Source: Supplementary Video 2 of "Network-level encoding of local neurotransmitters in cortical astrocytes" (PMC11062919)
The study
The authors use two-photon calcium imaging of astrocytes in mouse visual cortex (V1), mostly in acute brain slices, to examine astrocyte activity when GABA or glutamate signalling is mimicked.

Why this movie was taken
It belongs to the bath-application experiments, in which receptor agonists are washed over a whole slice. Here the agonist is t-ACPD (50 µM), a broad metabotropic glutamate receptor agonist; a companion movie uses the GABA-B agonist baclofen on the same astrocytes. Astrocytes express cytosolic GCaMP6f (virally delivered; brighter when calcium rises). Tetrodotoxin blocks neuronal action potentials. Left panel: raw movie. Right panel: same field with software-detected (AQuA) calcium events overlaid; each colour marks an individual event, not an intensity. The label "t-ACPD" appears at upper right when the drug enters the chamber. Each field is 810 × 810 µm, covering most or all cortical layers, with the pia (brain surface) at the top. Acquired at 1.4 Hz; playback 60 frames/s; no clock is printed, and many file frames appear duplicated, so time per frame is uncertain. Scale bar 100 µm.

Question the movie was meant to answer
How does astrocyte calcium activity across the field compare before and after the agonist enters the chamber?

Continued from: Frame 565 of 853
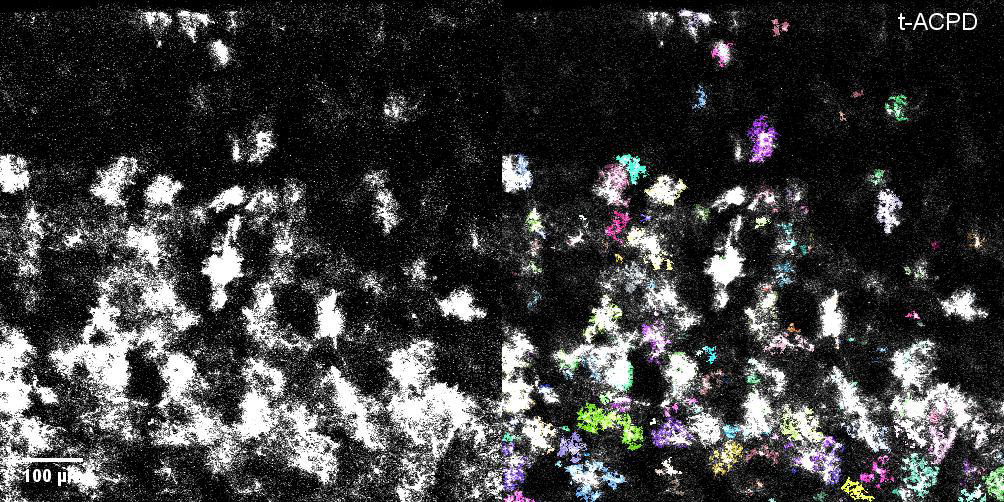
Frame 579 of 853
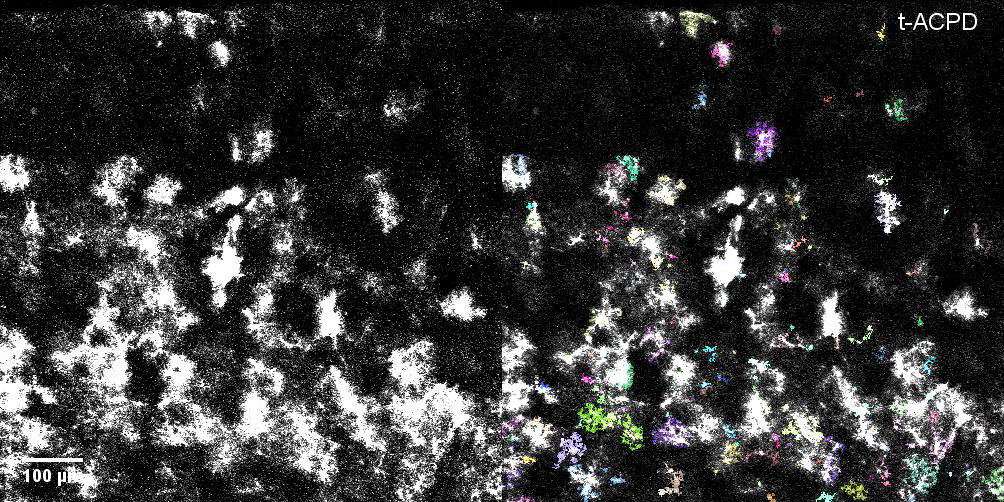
The t-ACPD response keeps waning, and the decline now includes parts of the deepest layers, while the brightest cells and much of the deep cluster stay elevated. Territories mostly empty by breaking up rather than switching off. A mid-depth astrocyte below the bright edge cells holds its patch for several samples, then fragments to specks, and a mid-deep territory in the cluster thins steadily to a few strands. Several deepest events shrink too, although a large one about 90 µm across barely changes. Such different time courses under a shared bath suggest that each cell sets its own balance of release, store refilling and clearance.

New activity is now mostly small. One deep site grows to about 35 µm and persists, while a mid-depth far-side astrocyte brightens at its upper end.

At the pia, calcium is still climbing as deeper cells decline. A flat process about 45 µm long is newly marked, and several surface sites pulse again, dipping between pulses. Most deeper cells answered with one long rise, so the glia limitans is both late and more rhythmic, probably because its stores refill and release in cycles under continuing receptor drive.

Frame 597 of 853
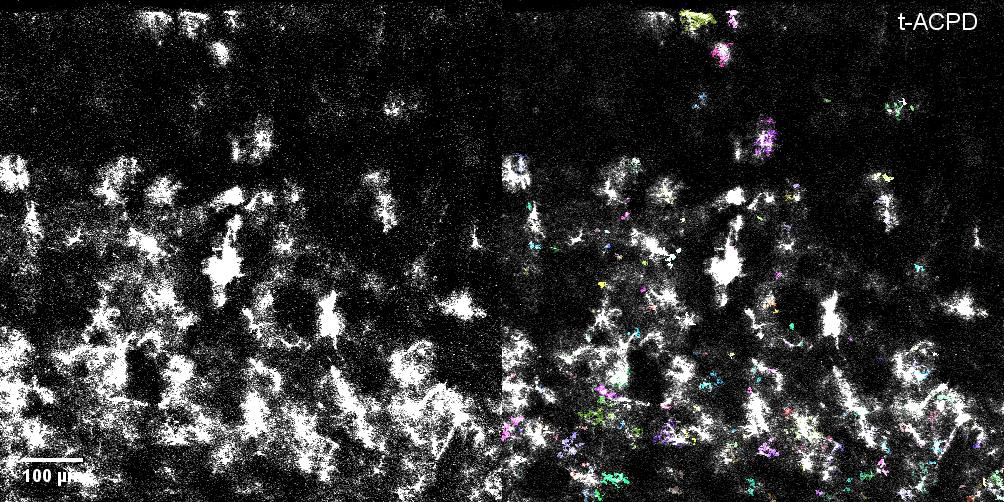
The t-ACPD response keeps waning, and the late-recruited edge astrocytes are now joining the decline: one marked site there drops out, an adjacent cell's event shrinks, and the superficial patch above them thins. Starting later, these cells also fade later, as expected if each cell's decline runs from its own activation. The large deep event that had barely changed now breaks steadily into scattered remnants, so its resistance was only delay.

As territories empty, main branches and cell bodies stand out from the fading haze of fine processes. The fine processes probably clear calcium sooner, with their high surface-to-volume ratio favouring extrusion, although stronger GCaMP6f signal in thicker parts could look similar.

Small local events persist. A flat site about 50 µm long appears in the deepest layers and holds, and another deep site grows to about 35 µm before weakening. At the pia, the established process stays active as a neighbouring one is newly marked, so the glia limitans still outlasts many deeper territories.

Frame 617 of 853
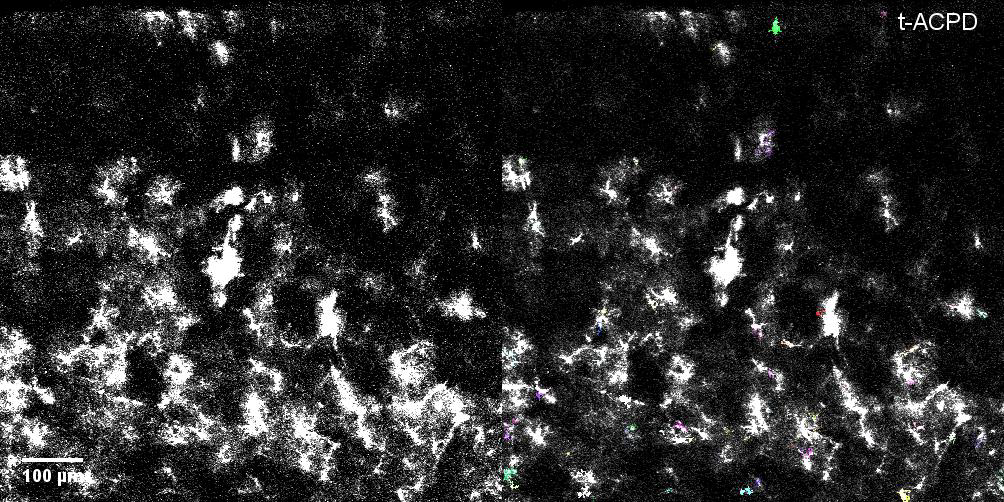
The t-ACPD response keeps settling, though calcium falls more slowly than the event count suggests. AQuA marks drop from about a hundred, many of them fragments, to roughly thirty, mostly small, with the steepest loss early in the interval, yet GCaMP6f signal across the field still holds more than half of its peak rise. Broad events in the deep cluster break up first, while many cell bodies and main branches stay bright. Much of this elevation therefore changes too slowly to count as events. Receptor desensitisation or store depletion with the agonist still present fits the decline.

The glia limitans remains active. The marked pial process loses its event, but only after another peak near frame 601, and it dips without returning to baseline, as between its earlier pulses. Its neighbour along the surface stays strongly raised throughout, and a subpial site that also fired during baseline lights up again. The cell beneath the pia does lose its event and dims slowly. In the deep cluster, a process bordering the dark gap, possibly an endfoot if that gap is a vessel, rises for several samples and then stops. Some compartments can therefore still release calcium locally.

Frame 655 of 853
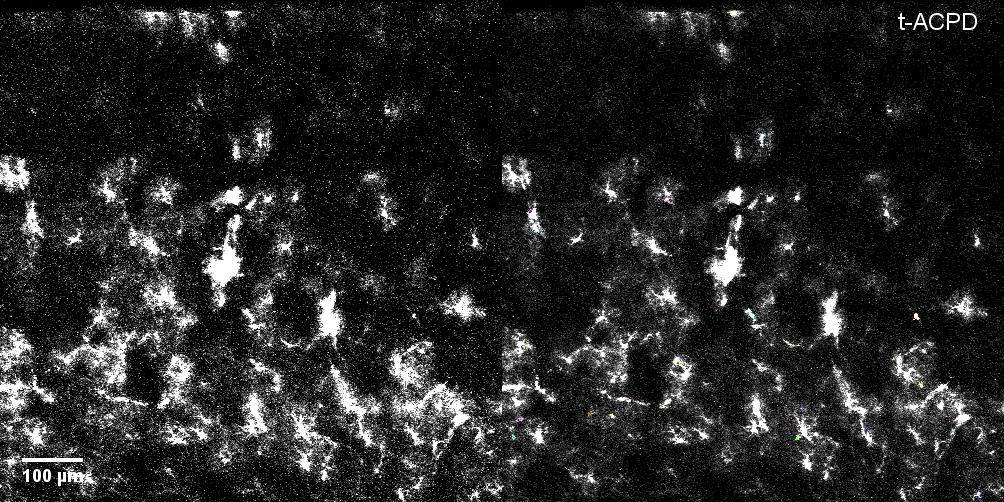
The astrocytes are returning to small, baseline-like events, but not to baseline calcium. AQuA marks fall from roughly thirty to about ten, nearly all specks, while GCaMP6f signal across the field still holds about 40% of its peak rise. The loss is uneven: the haze of fine processes has shed about 70% of its rise, whereas cell bodies and main branches keep about half. With t-ACPD presumably still present, receptors that have only partly desensitised probably sustain the slowly falling remainder, which event detection overlooks.

Pulsed release continues on top of this. The pial process peaks near 629 and again near 649 at the same spot; its neighbour pulses on its own timing, and a third, subpial site fires with the first pulse only. A thin process in the deep layers, which has been pulsing since the response began, keeps rising and falling too. These compartments probably keep stores that refill between releases. Two adjacent mid-depth astrocytes at the field's edge hold longer, partial events that then fade, as does a deep patch about 25 µm wide. None of these recruits the wider network.

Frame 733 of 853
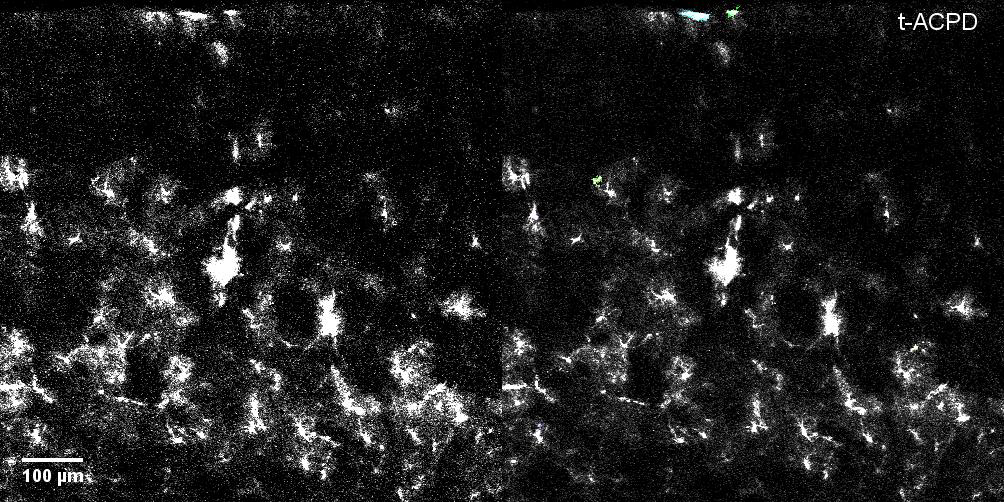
The astrocytes remain in the residual state: AQuA marks mostly small sites, varying from one to over a dozen, while calcium in the mid and deep layers drifts down from about 40% to under a quarter of its peak rise. Cell bodies and main branches stay bright as the fine-process haze thins further, consistent with weak, continuing receptor drive.

The clearest activity is rhythmic. The pial process, about 45–50 µm long, pulses roughly every twenty frames and is strongly active now. Its neighbour along the surface pulses about as often, and a third site over 100 µm along fires several times. Some pulses line up, but no more than chance allows for sites that fire this often, so they need no coupling or common trigger. These places fired only occasionally at baseline, so t-ACPD has probably raised their rate. A thin deep process shows similar cycles, so pulsing is not unique to the glia limitans.

Elsewhere, small processes beside the brightest astrocytes are marked at shifting spots, and one mid-depth astrocyte ends with a rise confined to its margin. These probably reflect local release from recovered stores, without recruiting the network.

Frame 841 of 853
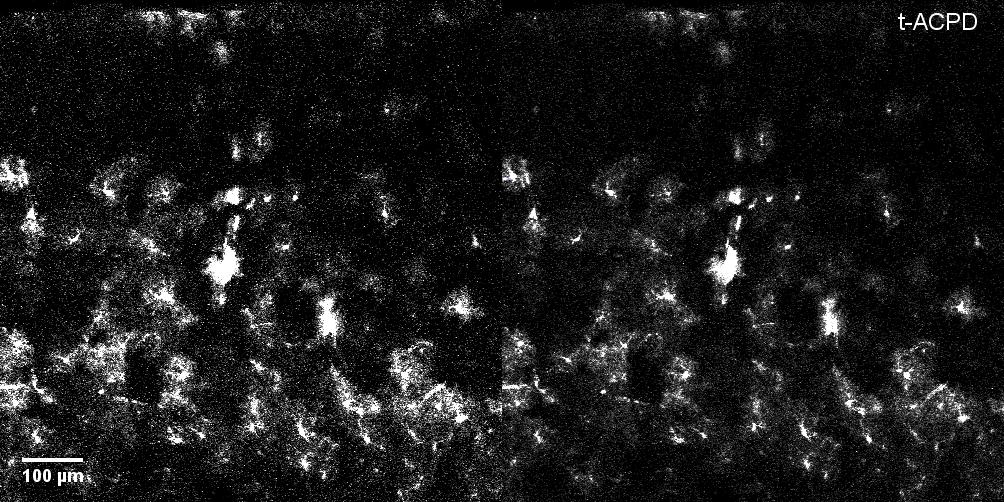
The t-ACPD response has run down to its quietest event state yet: AQuA marks dwindle from a few small sites to none, briefly near frame 820 and again now, although calcium across the field still holds about 14% of its peak rise. What remains lies mostly in cell bodies and branches, while the fine-process haze is close to its starting level. Baseline also had moments without events, so silence alone does not show exhausted stores.

Pulsing persists beneath this quiet. The pial process peaks again near 783 and 793, its neighbour keeps its own sequence of pulses, and the subpial site fires near 799 and 831, so the surface sites still release calcium separately. A thin process in the deep layers also keeps cycling. The margin of one mid-depth astrocyte, raised since about frame 730, falls by about 775 and then makes a weaker second rise before stopping.

Across the movie, agonist turned sparse local signalling into broad, asynchronous, cell-wide rises that faded despite its presumed presence, probably through receptor desensitisation or store depletion, leaving a few compartments pulsing.

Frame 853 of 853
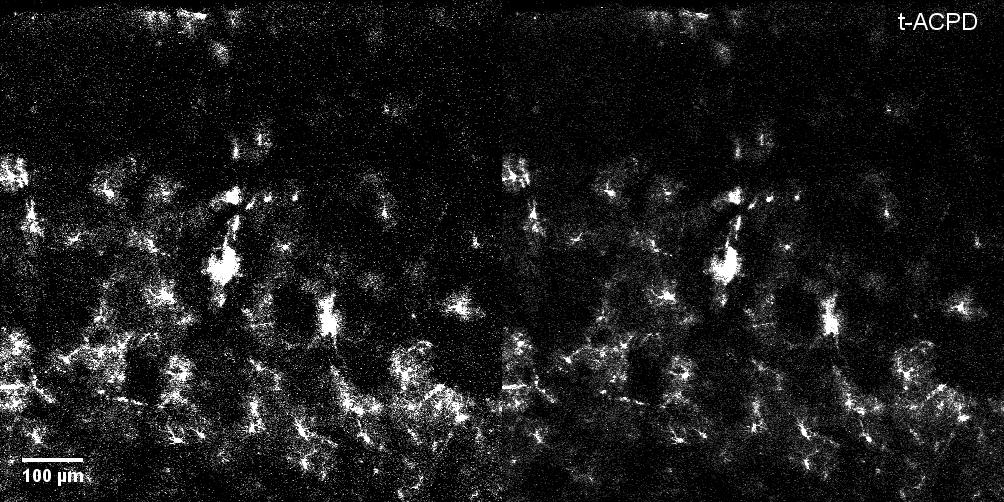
The astrocyte network ends in its residual state, with local calcium release marked at only three places. A process along the pia is marked by AQuA straight after the silent moment, stays active over about 30–35 µm, then drops out, although GCaMP6f signal there is still visible at the end. A mid-depth astrocyte at the field's edge is marked at a tiny site, goes quiet and is marked once more. A thin process in the deep layers, pulsing since the response began, is marked at its own latest peak. The event-free state in the last note was therefore a brief pause rather than a final run-down. All three places can still release calcium repeatedly, probably from stores that refill.

Elsewhere, deep cell bodies and branches hold their signal with no change beyond flicker, so any decline is now too slow to see here. Weak, continuing receptor drive could explain this, alongside high GCaMP6f expression in the brightest cells. Without washout or a receptor antagonist, the movie cannot show whether the remaining elevation needs t-ACPD, or whether desensitisation or store depletion ended the main response.

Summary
Cortical astrocytes signal through calcium, released partly from internal stores, and metabotropic glutamate receptors can drive that release. Times are frame numbers because seconds per frame are uncertain. Before the drug, with tetrodotoxin blocking spikes, the astrocytes made only small, scattered calcium rises at all depths, from none to about ten marked at once. The t-ACPD label appeared at about frame 457. After about 30 frames, cells across the cortex rose asynchronously: AQuA marked about 25 events near 503, 50 at 509 and 100 at 517. Local rises often grew to fill a cell's territory. Pial processes joined last. A plateau held around 537–551 while some cells already declined. From 565 territories broke up, and by 655 only about ten events remained, nearly all small. Calcium itself fell more slowly: about 40% of the peak rise remained at 655 and 14% at 853, mainly in somata and branches. Scattered recruitment suggests direct receptor activation with cell-specific sensitivity; the decline probably reflects desensitisation or store depletion.

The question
Astrocyte calcium activity rose strongly after t-ACPD entered. Sparse, local events (frames 1–456) became about a hundred, many cell-sized, across most of the cortical depth (503–551), with the largest signal in mid and deep layers. Mean GCaMP6f signal reached about 2.5 times baseline on this display. The increase was transient in events, back near baseline numbers by about 700, but some calcium stayed elevated at 853. The movie answers the before/after comparison clearly for this field; 433, 503, 527 and 655 show it best. The companion baclofen movie of the same field is a useful comparison: there, events rose to about 30 at most, nearly all small, so solution exchange alone does not produce cell-wide rises. The cause is answered only partly. There is no vehicle, antagonist or washout, receptor subtype is unresolved, and neuronal receptors could contribute. Saturated display and uneven GCaMP6f expression limit comparisons of amplitude and layer.

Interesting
1. Calcium outlasts the response in main branches. By 853 the fine-process haze has lost about 90% of its rise, while somata and branches, some possibly endfeet, keep a quarter or more. Fine processes may extrude calcium faster. The difference is clear but its size is not, because clipped branches hide their true peak; GCaMP6f distribution could contribute. A small static bright spot stays steady, which argues against focal drift. Test with a co-expressed static fluorophore, z-stacks and blockers of calcium extrusion.

2. A few processes oscillate under continuous agonist. A branch of the brightest astrocyte cycles about every ten to twelve frames (521–565) while its cell body stays high, then settles. Pial processes pulse about every 20 frames from 555 to the end, around four times as often as at baseline, and a deep process also cycles. Pulses at different pial sites coincide no more than chance allows. Refilling stores that fire independently would explain this. The rate increase is fairly certain; that it needs t-ACPD is likely but untested, although the same pial sites pulsed only rarely in the baclofen movie. Test with washout, mGluR5 and mGluR3 antagonists, store depletion and gap-junction block.

3. Astrocytes sharing one bath differ in latency and duration (487–597). Pial processes are latest, but many superficial astrocytes rise almost as early as deeper ones. Nearby tissue responds at similar times only within about 50–75 µm, with a weak trend from the side of the first responders to the other. Receptor level or store state may vary by cell; the trend suggests drug access also contributes. The timing differences are clear; their cause is a guess. Test with repeated applications, uniform uncaging and receptor labelling or knockout.

